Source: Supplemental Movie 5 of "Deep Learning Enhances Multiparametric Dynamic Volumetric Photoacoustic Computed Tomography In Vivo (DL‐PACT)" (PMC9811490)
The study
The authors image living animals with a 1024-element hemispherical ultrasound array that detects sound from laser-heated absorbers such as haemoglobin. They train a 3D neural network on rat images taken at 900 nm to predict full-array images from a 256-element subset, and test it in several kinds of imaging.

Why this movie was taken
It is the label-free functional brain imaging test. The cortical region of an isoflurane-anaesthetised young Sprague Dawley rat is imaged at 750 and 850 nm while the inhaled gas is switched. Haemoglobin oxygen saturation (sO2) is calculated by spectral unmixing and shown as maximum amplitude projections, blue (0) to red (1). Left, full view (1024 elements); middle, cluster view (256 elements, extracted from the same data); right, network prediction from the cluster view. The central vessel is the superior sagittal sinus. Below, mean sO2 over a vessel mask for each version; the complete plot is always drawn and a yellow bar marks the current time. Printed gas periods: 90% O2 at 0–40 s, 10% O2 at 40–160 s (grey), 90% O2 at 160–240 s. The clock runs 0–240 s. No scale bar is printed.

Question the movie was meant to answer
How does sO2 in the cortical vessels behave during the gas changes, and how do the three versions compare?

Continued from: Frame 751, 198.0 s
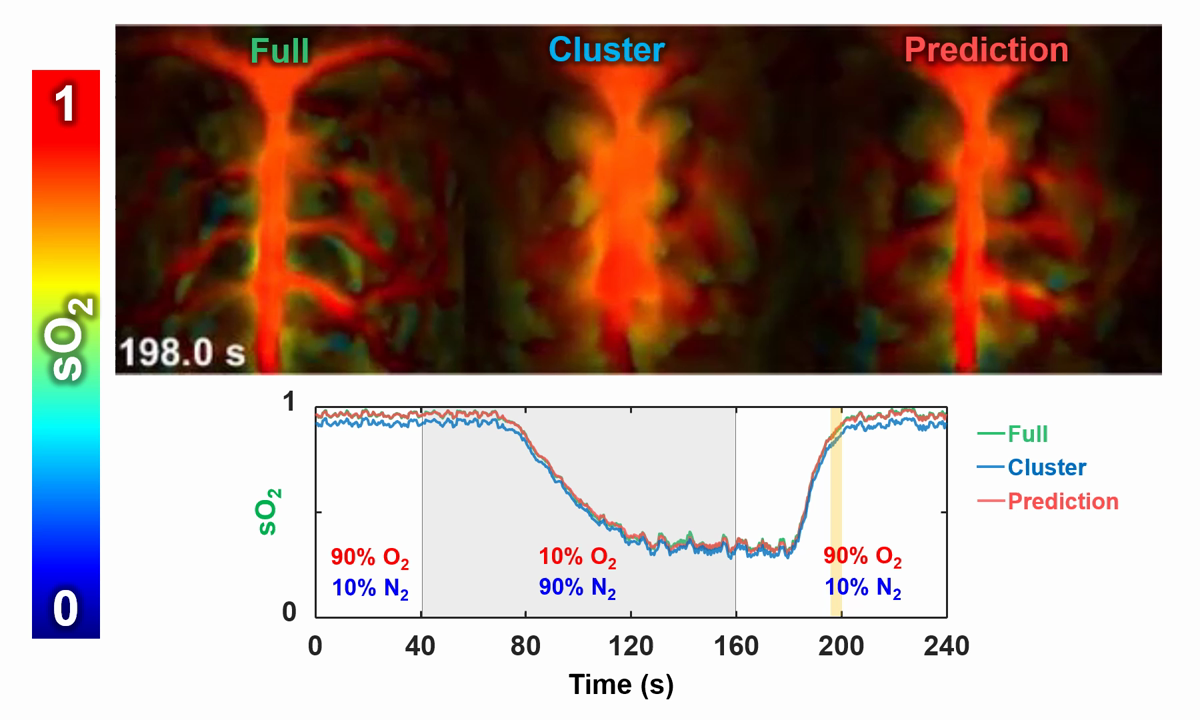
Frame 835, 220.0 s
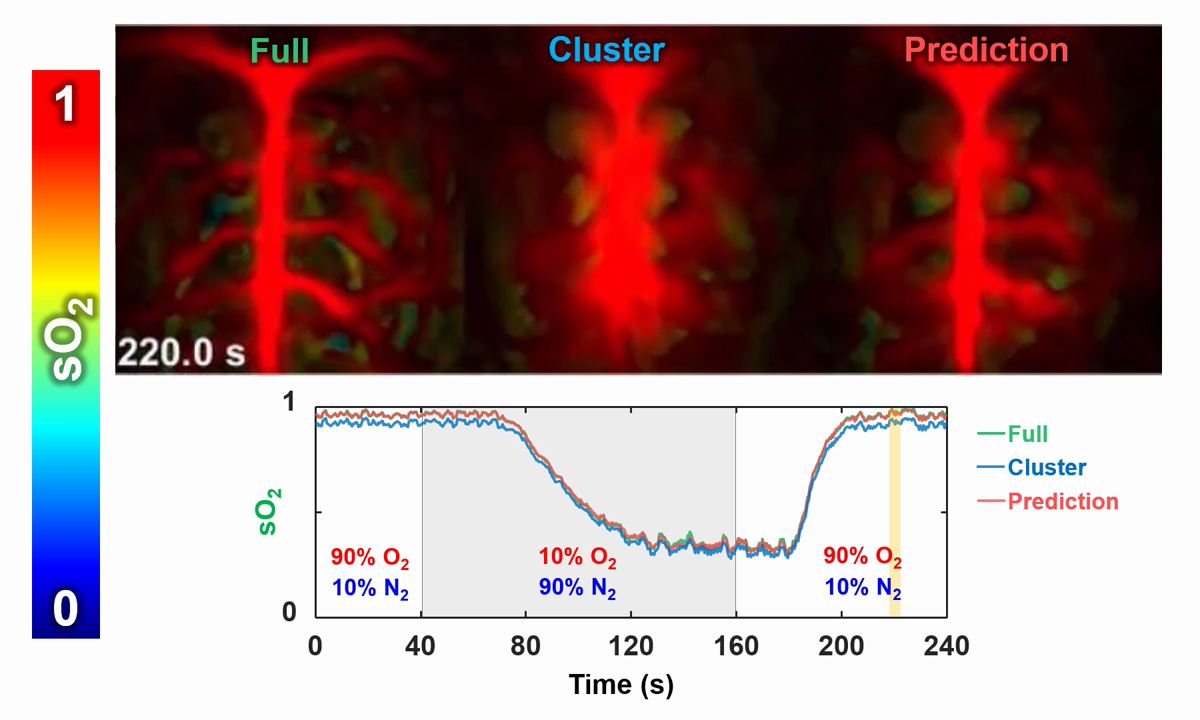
The cortical circulation returns to its hyperoxic steady state: arterial blood is probably fully loaded again, so red cells leave the tissue with nearly all their haemoglobin oxygenated. The full-view mean climbs from just under 0.9 to about 0.95 by roughly 204 s, then levels off. Recovery therefore takes about 23 s from its onset near 181 s, against roughly 50 s for the fall. The mid-sinus catches up with its tributaries by about 209–212 s, although the map scale tops out near 0.87 and would hide any remaining difference.

By 220 s the mean is level with baseline, within the ripple. The sinus outline is slower: toward the confluence it is still about a tenth broader than before hypoxia until about 218 s, in all three views. Because the displayed sO2 has by then returned to its starting range, the display scale itself does not cause the broadening. Veins still holding extra blood would fit, as would a small head shift; neither is measured. The oxygen balance looks reversible, but sO2 alone cannot show whether neurons recovered fully. The patches beside the tributaries persist, as at baseline.

The cluster mean stays about 0.04 low; the prediction matches the full-view mean, and its sinus no longer visibly leads.

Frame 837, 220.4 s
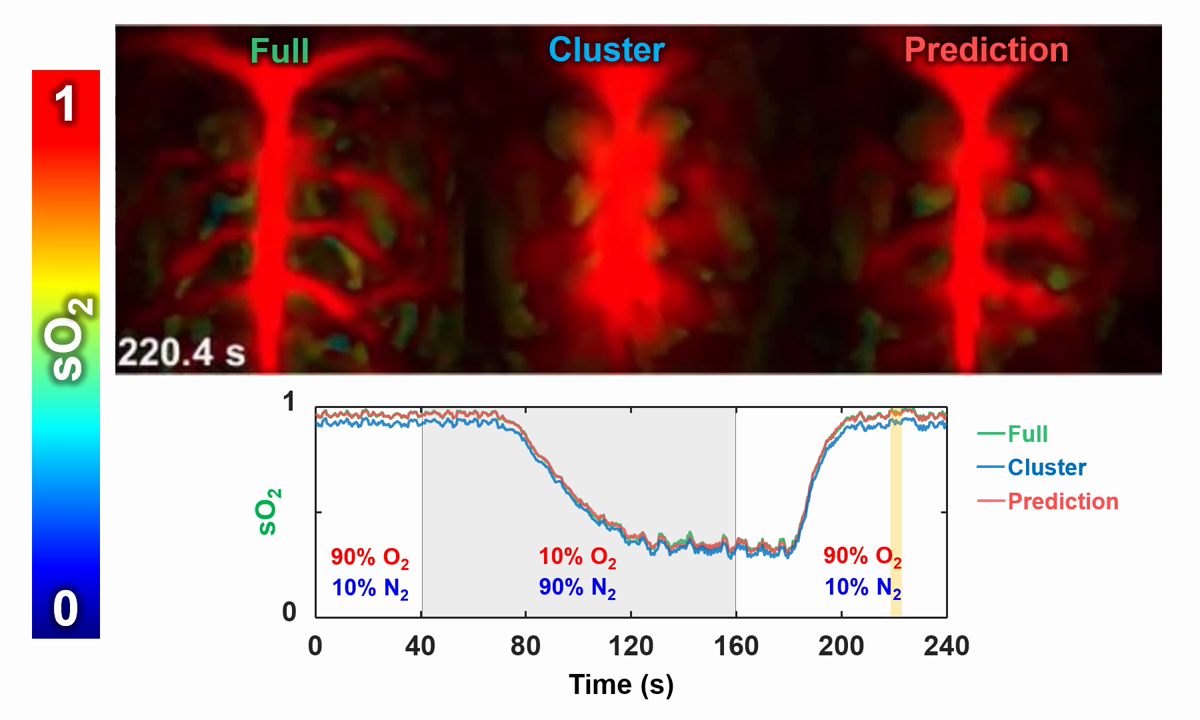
The cortical circulation shows no detectable change in oxygenation over these 0.4 s. The sinus, its tributaries and the patches between veins keep their sO2, and the full-view mean stays near 0.97, as expected when arterial blood is probably fully loaded and tissue takes a steady share. The interval is shorter than a typical breath under isoflurane, and near saturation a small change in lung oxygen would barely move haemoglobin anyway. The sinus looks wider at the end, but the signal of the whole image rises at the same moment, so this is flicker from breathing movement or the laser rather than venous dilation.

On the complete plot, the mean rises in a low hump, to about 0.98 near 224–226 s, then settles back to about 0.95 by roughly 230 s. Its late start, well after recovery levels off, and its small size make a post-hypoxic surge in flow an unlikely reading, though flow is not measured; slow vascular fluctuation or measurement drift could produce it. The cluster deficit and the prediction's match to the full-view mean are unchanged.

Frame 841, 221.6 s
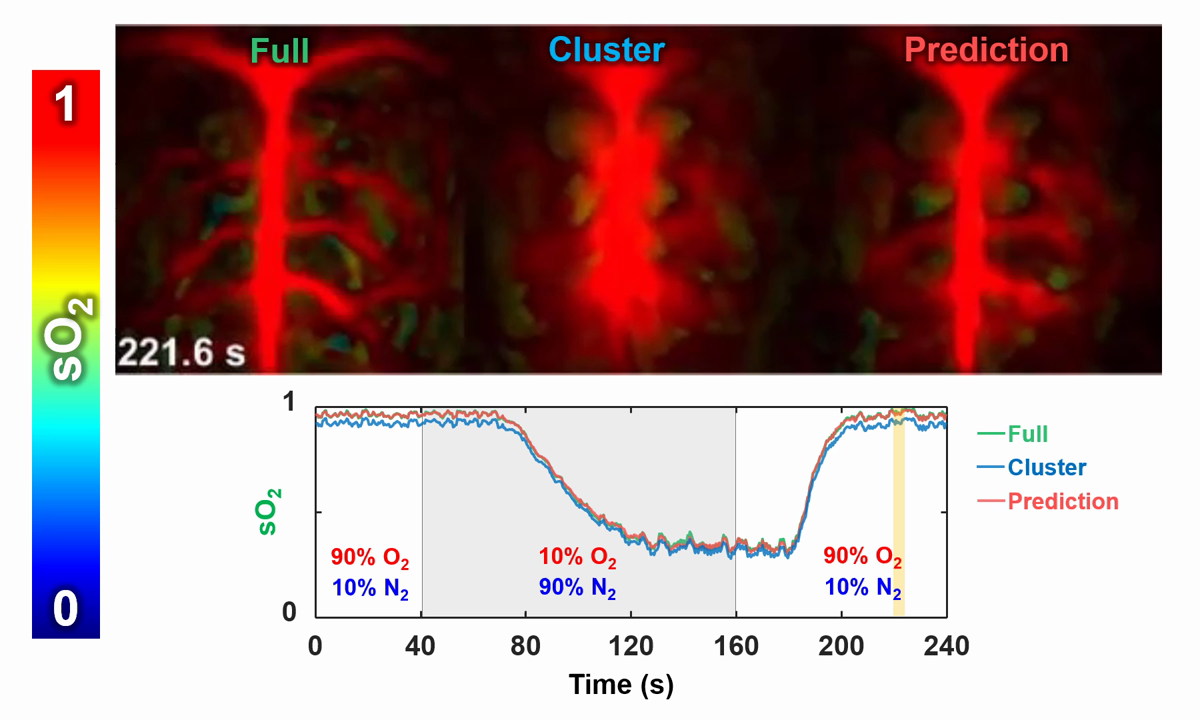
The cortical circulation stays in its recovered, hyperoxic steady state over these 1.2 s. The sinus and its tributaries keep the same high sO2, and the full-view mean stays near 0.97, within its ripple, so oxygen delivery and tissue uptake probably remain matched.

The full-view sinus and several tributaries look slightly thinner by 221.6 s, but this appears within the last 0.4 s and the patches between veins fade slightly at the same time. Venous constriction would not be expected to dim separate, weakly absorbing areas together, and a real change in flow or blood volume would usually build over a second or more. A brief drop in overall photoacoustic signal, from breathing movement or laser variation, is more likely. sO2 depends on the ratio of the two wavelengths, so it would be little affected if both weakened equally. The cluster deficit and the prediction's match to the full-view mean do not change.

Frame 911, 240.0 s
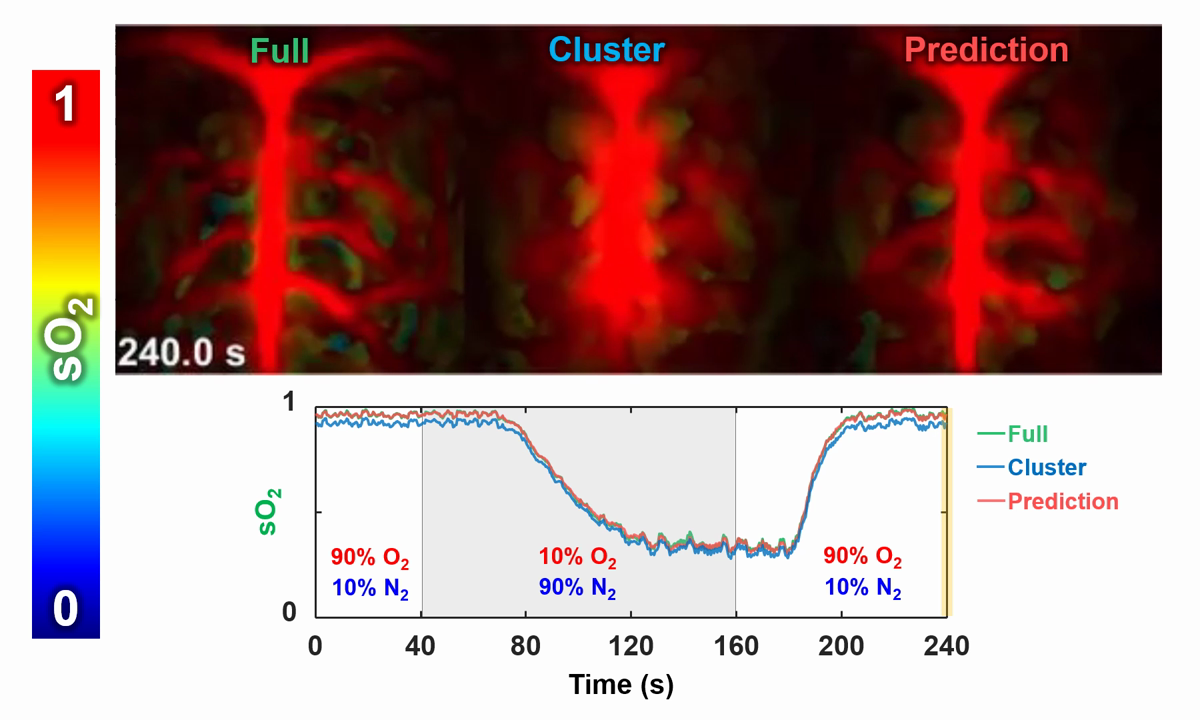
The cortical circulation holds its recovered, hyperoxic balance to the end of the recording, with the sinus and tributaries keeping high sO2. The full-view mean peaks near 0.98 around 224–227 s, drops back within a few seconds, and ends near 0.95, within about 0.01 of its starting value. Within the plot's ripple, the venous oxygen balance is therefore reversible after 2 min of 10% O2.

The sinus outline also returns to its pre-hypoxia width by about 230 s, some 25 s after sO2 levelled off. A delayed release of extra venous blood would fit this lag, but a small head movement settling back would too, and sO2 does not show whether flow or neuronal metabolism returned to baseline.

The patches between veins persist at mid to low sO2 and read slightly lower than at the start. Blood this poor in oxygen would be hard to reconcile with draining veins near 0.95 unless it contributed very little flow, so unmixing error in weak signal now seems the likelier explanation for this persistent part.

The cluster view keeps its deficit of 0.03–0.04 and the prediction matches the full view, so the prediction's visible sinus errors were confined to low or changing sO2; at this level the map scale is at its upper limit and would hide small ones.

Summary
Oxygen saturation in these cortical veins reflects what the lungs load onto haemoglobin, how fast blood flows and how much oxygen tissue removes. On 90% O2, blood drained into the superior sagittal sinus at a mean sO2 near 0.96. After the switch to 10% O2 at 40 s, the veins held this value until about 70–75 s, probably because gas delivery was slow and lung oxygen had to wash out. Venous haemoglobin then lost oxygen, quickly at first and more slowly after 100 s, reaching a plateau near 0.34 by about 127 s. It declined no further, so delivery and uptake had probably reached a new balance. Oxygen returned at 160 s, but recovery began only near 181 s; it passed 0.65 by 188.8 s and levelled off near 0.95 by about 204 s. The sinus outline broadened from about 115–120 s, by 10–15% toward the confluence, and returned only by about 230 s, well after sO2. Venous sO2 ended within 0.01 of its starting value, although flow and neuronal recovery were not measured.

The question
The movie clearly shows a delayed, large and reversible fall in mean venous sO2 (0.0, 57.2, 112.8, 188.8 and 240.0 s). It answers the comparison partly. The cluster view follows the time course but blurs the veins and reads 0.03–0.04 low at high sO2, about 0.02–0.03 at low. The prediction restores larger tributaries and nearly matches the full-view mean, yet its sinus reads too high during the fall, by up to about 0.08 on the map scale near 100 s, and again at 188.8 s. The mean hides these local errors. The maps appear limited to about 0.37–0.87 on their scale, so vessels cannot be compared at the plateau or near full saturation, and between those limits the sinus reads about 0.1 below the plotted mean. Absolute accuracy remains open: this is one animal, without blood-gas reference, and all three versions share the same data.

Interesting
1. Recovery took about 23 s from onset, the fall about 50 s. The difference is clear; gas wash-in and haemoglobin's dissociation curve could explain it, with ventilation or flow contributing. Recording inspired and end-tidal oxygen, arterial sO2 and laser-speckle flow would separate these.

2. The sinus broadened late in the fall and stayed broad for about 15 s after sO2 levelled off. Raised brain blood volume at 10% O2 is known in anaesthetised rats (PMC2409813), but there it was measured by MRI in tissue, and here a stronger signal or a small head shift could also move the edge. Unsaturated images at each wavelength, motion tracking and an air-only control would test it.

3. Outer tributaries read higher than the mid-sinus during both the fall and early recovery. An upstream lead of about 1 s plus a steady offset of about 0.04 fits both; the offset could be mixing or unmixing bias. A streak beside the confluence stays above the sinus and recovers before it, so it may be an artery. Vessel-by-vessel flow mapping and more wavelengths with light-attenuation correction would distinguish these.

4. The hypoxic plateau swings irregularly by about 0.05, more than baseline. Slow vasomotion or uneven breathing is possible, but confidence is low because unmixing noise may vary with sO2. Respiratory and flow recordings, plus a blood phantom at fixed low sO2, would test this.

